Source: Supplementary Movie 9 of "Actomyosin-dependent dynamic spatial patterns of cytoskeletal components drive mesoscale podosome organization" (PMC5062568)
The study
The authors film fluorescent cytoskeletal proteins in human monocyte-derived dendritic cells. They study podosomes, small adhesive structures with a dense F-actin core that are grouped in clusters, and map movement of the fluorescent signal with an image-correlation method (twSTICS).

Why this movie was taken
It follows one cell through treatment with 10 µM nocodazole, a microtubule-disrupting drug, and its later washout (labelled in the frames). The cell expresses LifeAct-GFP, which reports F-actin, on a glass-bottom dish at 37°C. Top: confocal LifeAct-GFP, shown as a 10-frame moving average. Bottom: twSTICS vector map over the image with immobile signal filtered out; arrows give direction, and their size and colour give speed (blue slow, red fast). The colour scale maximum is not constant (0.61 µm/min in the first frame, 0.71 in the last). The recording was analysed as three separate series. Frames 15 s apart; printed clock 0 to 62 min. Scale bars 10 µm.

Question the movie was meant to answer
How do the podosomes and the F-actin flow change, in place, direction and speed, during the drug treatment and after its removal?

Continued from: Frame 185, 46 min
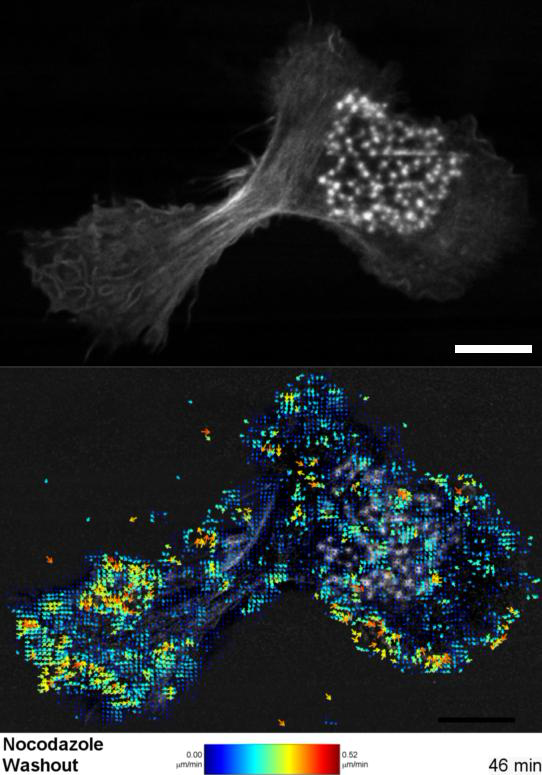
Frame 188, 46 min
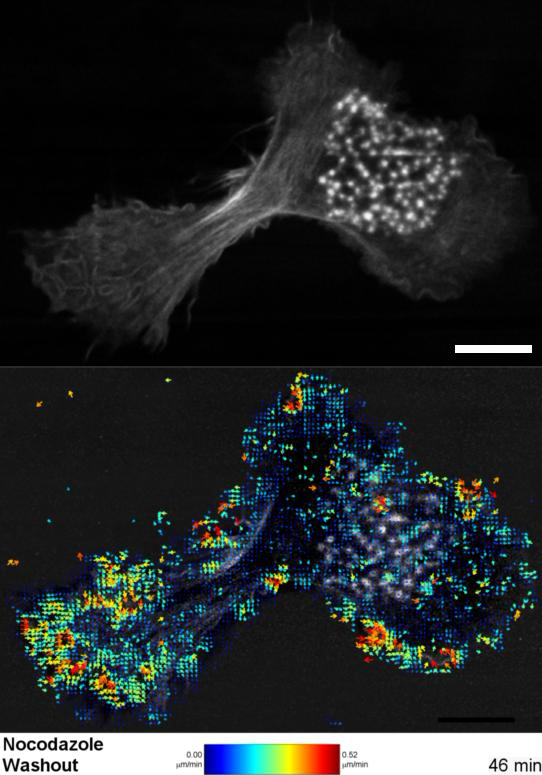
The cell concentrates its fast actin movement at the periphery while the podosome cluster holds still. Over less than a minute, on the unchanged scale, two patches on the lobe's body-facing lower edge build steadily to about 0.45–0.5 µm/min. Smaller patches at the upper extension's tip and on the nearby lobe rim do the same. Meanwhile, the moderate patches where the body meets the cluster fade. These patches sit on ruffling margins and their vectors differ in direction, so local membrane ruffling with actin turnover, perhaps Rac-driven, fits better than a contractile stream.

Almost all cores keep their positions and brightness, and flow among them stays slow to moderate, as expected of an anchored, linked network. One small fast patch near the scan streak could reflect a few cores rearranging or the artefact itself. The arm's loops soften slightly while its tip actin speeds up, suggesting the ridges are mobile folds rather than fixed bundles.

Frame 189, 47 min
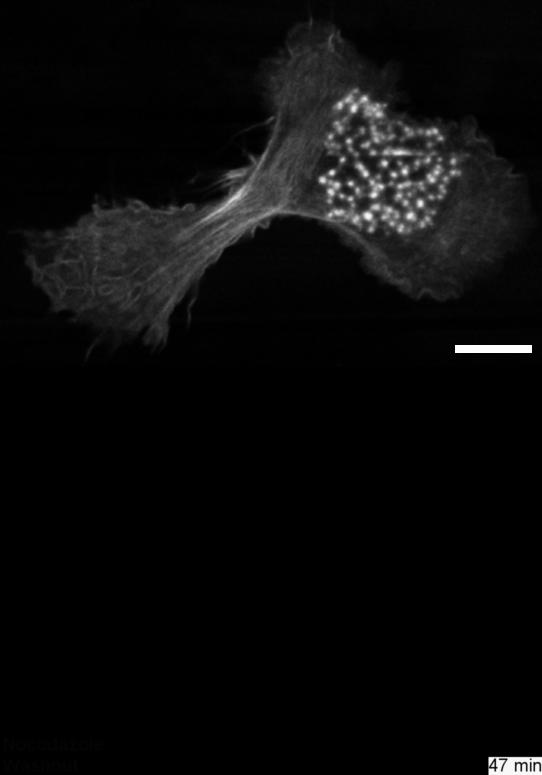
The cell keeps its rebuilt podosome network essentially unchanged over this short step. The roughly hundred cores hold their positions and brightness, and the cable at the base of the long arm and the ruffled margins of the lobe also persist. This fits cores that are anchored to the substrate and linked to their neighbours, although so short an interval, averaged over ten frames, could hide turnover of individual podosomes. The winding F-actin ridges near the arm's tip shift only slightly, too little to tell whether the recent peripheral activity is continuing.

The flow map is blank because the second of the three separately analysed series has probably ended, so the fast peripheral actin has not necessarily stopped moving. The washout label fades with it, which does not mean that nocodazole has returned. Speeds in the next series will need to be read against its own scale before they are compared with these.

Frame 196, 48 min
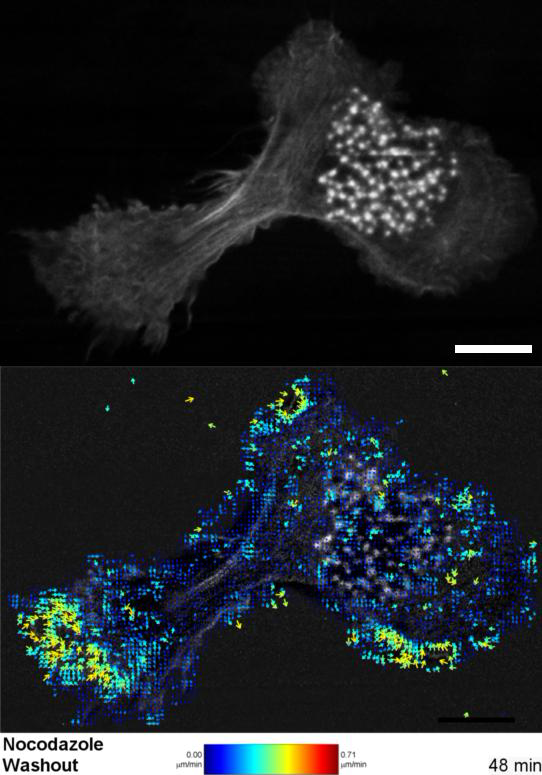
The cell keeps its fast actin at its spread margins while the rebuilt podosome cluster stays anchored. With flow mapping resumed, vectors of roughly 0.4 to 0.5 µm/min cluster at the long arm's tip, along the lobe's body-facing lower edge and at the upper extension's tip. Converted to this series' wider scale (maximum 0.71 µm/min), these speeds are close to or slightly below those before the break, so the peripheral activity persists rather than surging; the lobe rim nearest the upper extension has slowed. Flow among the cores and along the arm's cable is mostly slow, and directions still differ between regions.

The roughly hundred cores largely hold their places. The upper extension's tip broadens slightly and the lobe's outer margin advances by up to about a micron, fitting renewed protrusion, perhaps Rac-driven as microtubules recover. The arm's winding ridges blur and the bundles where the arm joins the body lose about a fifth of their brightness. The image shows no abrupt change and the cores stay sharp, so mobile folds and relaxing bundles explain this better than a focus shift, though tension itself is not measured.

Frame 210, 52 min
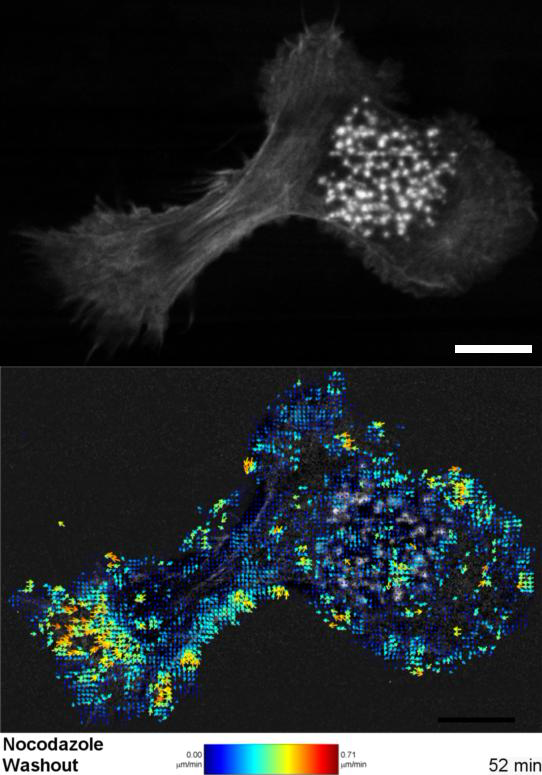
The cell draws in its long arm while the lobe with the podosomes stays spread and even widens slightly. The arm narrows along its edges and loses about 6% of its area, its winding ridges give way to straighter fibres, and spikes, probably retraction fibres, stand out at its tip. Localised actomyosin tension would probably do this, with myosin unseen. The upper extension keeps its size, although spikes also stand out at its tip, so retraction is confined mainly to the arm while protrusion continues at the lobe.

On the unchanged scale, the arm's tip quickens to about 0.5 µm/min, and from about 51 min a band of locally aligned flow forms along its narrowing, lobe-facing edge. The lobe's lower edge and upper extension's tip meanwhile slow, while the rim nearest the upper extension speeds up, so peripheral activity relocates.

The podosome cluster stays in place, but some cores crowd into short chains as moderate flow spreads in patches among them, probably local shifts and turnover within a linked network. No common flow direction emerges.

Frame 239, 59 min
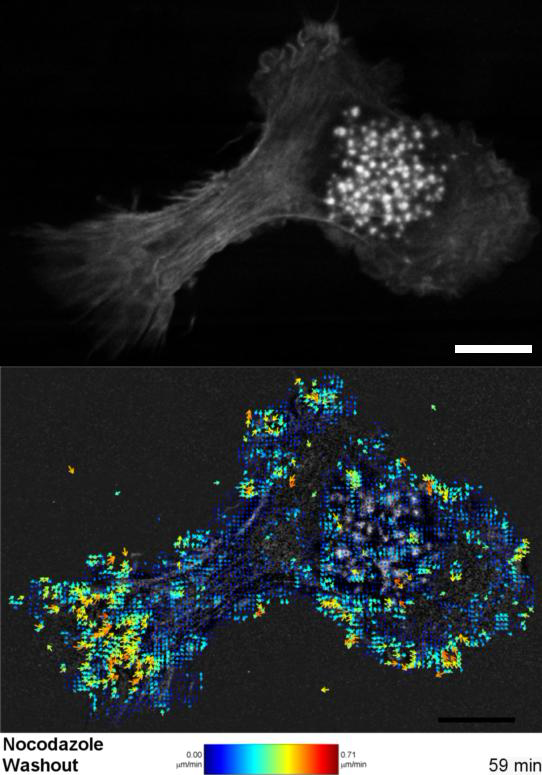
The cell settles its rebuilt podosomes into an anchored cluster while reorganising actin in its podosome-free extensions. The short chains of cores seen at 52 min resolve into more distinct, slightly unequal podosomes, and the cluster tightens a little as outlying cores fade or draw in. Local turnover plus tension between linked cores would explain this; the cluster does not travel. Flow among the cores stays mostly slow, with brief moderate patches, notably on the body-facing side around 58 min.

The long arm aligns its actin into straighter bundles running from its tip into the body, probably under actomyosin tension. On the unchanged scale, the flow band along its lobe-facing edge fades by about 54–56 min, so that contractile episode was brief, while its tip remains fast around slower bundles. Meanwhile, the upper extension's tip curls into looped ridges from about 56 min, and fast patches appear there and return along the lobe's lower margin. Membrane ruffling, perhaps Rac-driven, fits better than a directed stream.

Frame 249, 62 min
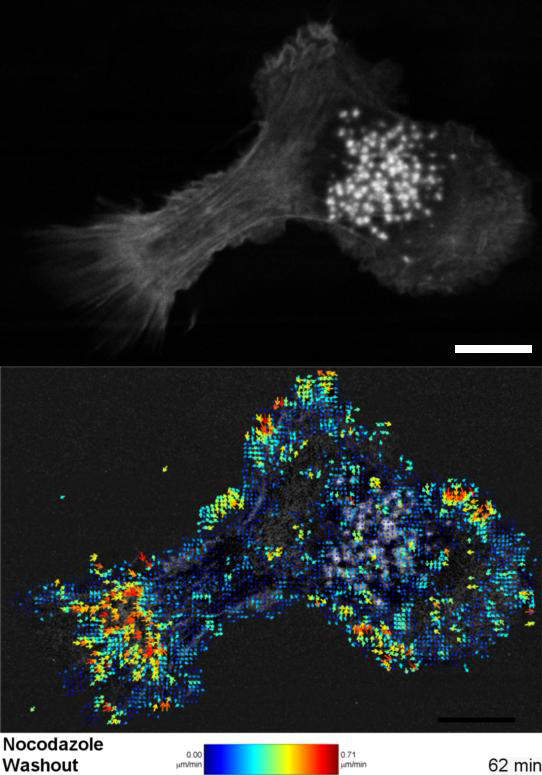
The cell ends the recording with its rebuilt podosome cluster anchored and its fastest actin at the margins. At the long arm's tip, flow climbs on the unchanged scale to about 0.55–0.7 µm/min by 61 min, then eases slightly. Fibres there splay into thin spikes and converge toward the arm, which keeps losing area while its bundled shaft stays slow. Actin turnover with myosin pulling probably drives this, though myosin is not imaged. Flow among the cores and in the upper extension also rises from about 60 min, and the cluster and extension dim slightly together, so a small focus drift may exaggerate the acceleration.

A band of locally aligned flow builds along the body's edge between the arm and upper extension. That edge loses its spikes and becomes scalloped, which suggests small protrusions filling in between them. The lobe rim nearest the upper extension also quickens.

The cores make only small shifts, and fast patches among them fade after about a minute, so these were probably local rearrangement or the same drift. Podosome loss therefore reversed after washout, in a cluster covering about 30% less area than at baseline with somewhat fewer cores, and still with no cell-wide stream. Microtubule recovery is the likely cause, but it remains unseen.

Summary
Podosomes are F-actin cores that anchor this dendritic cell and probably form a linked network. At 0 min, just over a hundred fill one broad lobe around a sparser centre. With nocodazole (labelled from 5 min), cores thin out in the middle and gather on the body-facing side, so the cluster opens into a ring with little net loss until about 14 min. Loss then accelerates from about 16 min, and by 22 min about a third of the cores remain bright. The lobe stays spread while bundles strengthen at its edge and along the arm. Microtubule loss activating RhoA–myosin II through GEF-H1, as shown in other dendritic cells (PMC7265309), would probably cause this, though none was imaged.

After washout (labelled by 24 min), losses and bundling continue until about 32 min. Cores then brighten in the lobe centre from 33 min, reach a few dozen by 37 min and about ninety by 40 min. The lobe's bundles soften as they return, but bundles where the arm joins the body peak at about 37 min and fade only after 45 min. The cluster widens and redistributes its cores until 46 min, then stays anchored to 62 min, while the arm slowly retracts and the lobe stays slightly enlarged.

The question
Partly answered. Place is clear: podosomes are lost from the lobe (0 versus 22 min), then reassemble (35, 46 min) as a more compact cluster nearer the cell body and upper extension; cores mostly appear locally rather than migrate in, and individual cores barely move. Speed is less clear. The burst among the cores at about 4–6.5 min lasts as long as one averaging window and affects every region at once, so it is probably a brief disturbance as drug was added. Flow in the podosome-free extensions stays faster for several minutes, which may be a real response. Flow among the cores is otherwise mostly slow, nearly stops in the emptied centre by 32 min, and returns as slow-to-moderate flow during reassembly. The fastest flow becomes peripheral (46, 62 min). Direction appears to agree only locally, without a visible cell-wide stream at any stage. Changing scales, focus changes, averaging and one cell without a vehicle control limit causal conclusions.

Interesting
1. The cell rebuilds its cluster about 8 µm from its original centre, toward the body and upper extension, on about 30% less area, leaving the outer lobe empty. Low tension or returning microtubules may define this site. The relocation is clear, the cause a guess; co-imaging microtubules and myosin II during washout would test it.

2. The cell waits about ten minutes after washout, then assembles most cores within about three, many beside existing ones. In two other cells of this study, on scratched glass, assembly was similarly abrupt, but the first cores came about two and eleven minutes after the washout label. The abrupt assembly thus looks general and the lag variable, suggesting a permissive threshold followed by cooperative assembly. Single-core tracking against simulated random placement, and ROCK inhibition at washout to see whether the lag shortens, would test this.

3. Podosomes return while bundles at the arm's base are still at their brightest, about ten minutes before those bundles fade, and the arm later retracts while the podosomes stay anchored. Regions of one cell may therefore regulate contractility separately, rather than the whole cell trading bundles for podosomes. The timing is clear, its mechanism uncertain. RhoA and Rac biosensors, or local photoactivation of RhoA in the arm, would test it.

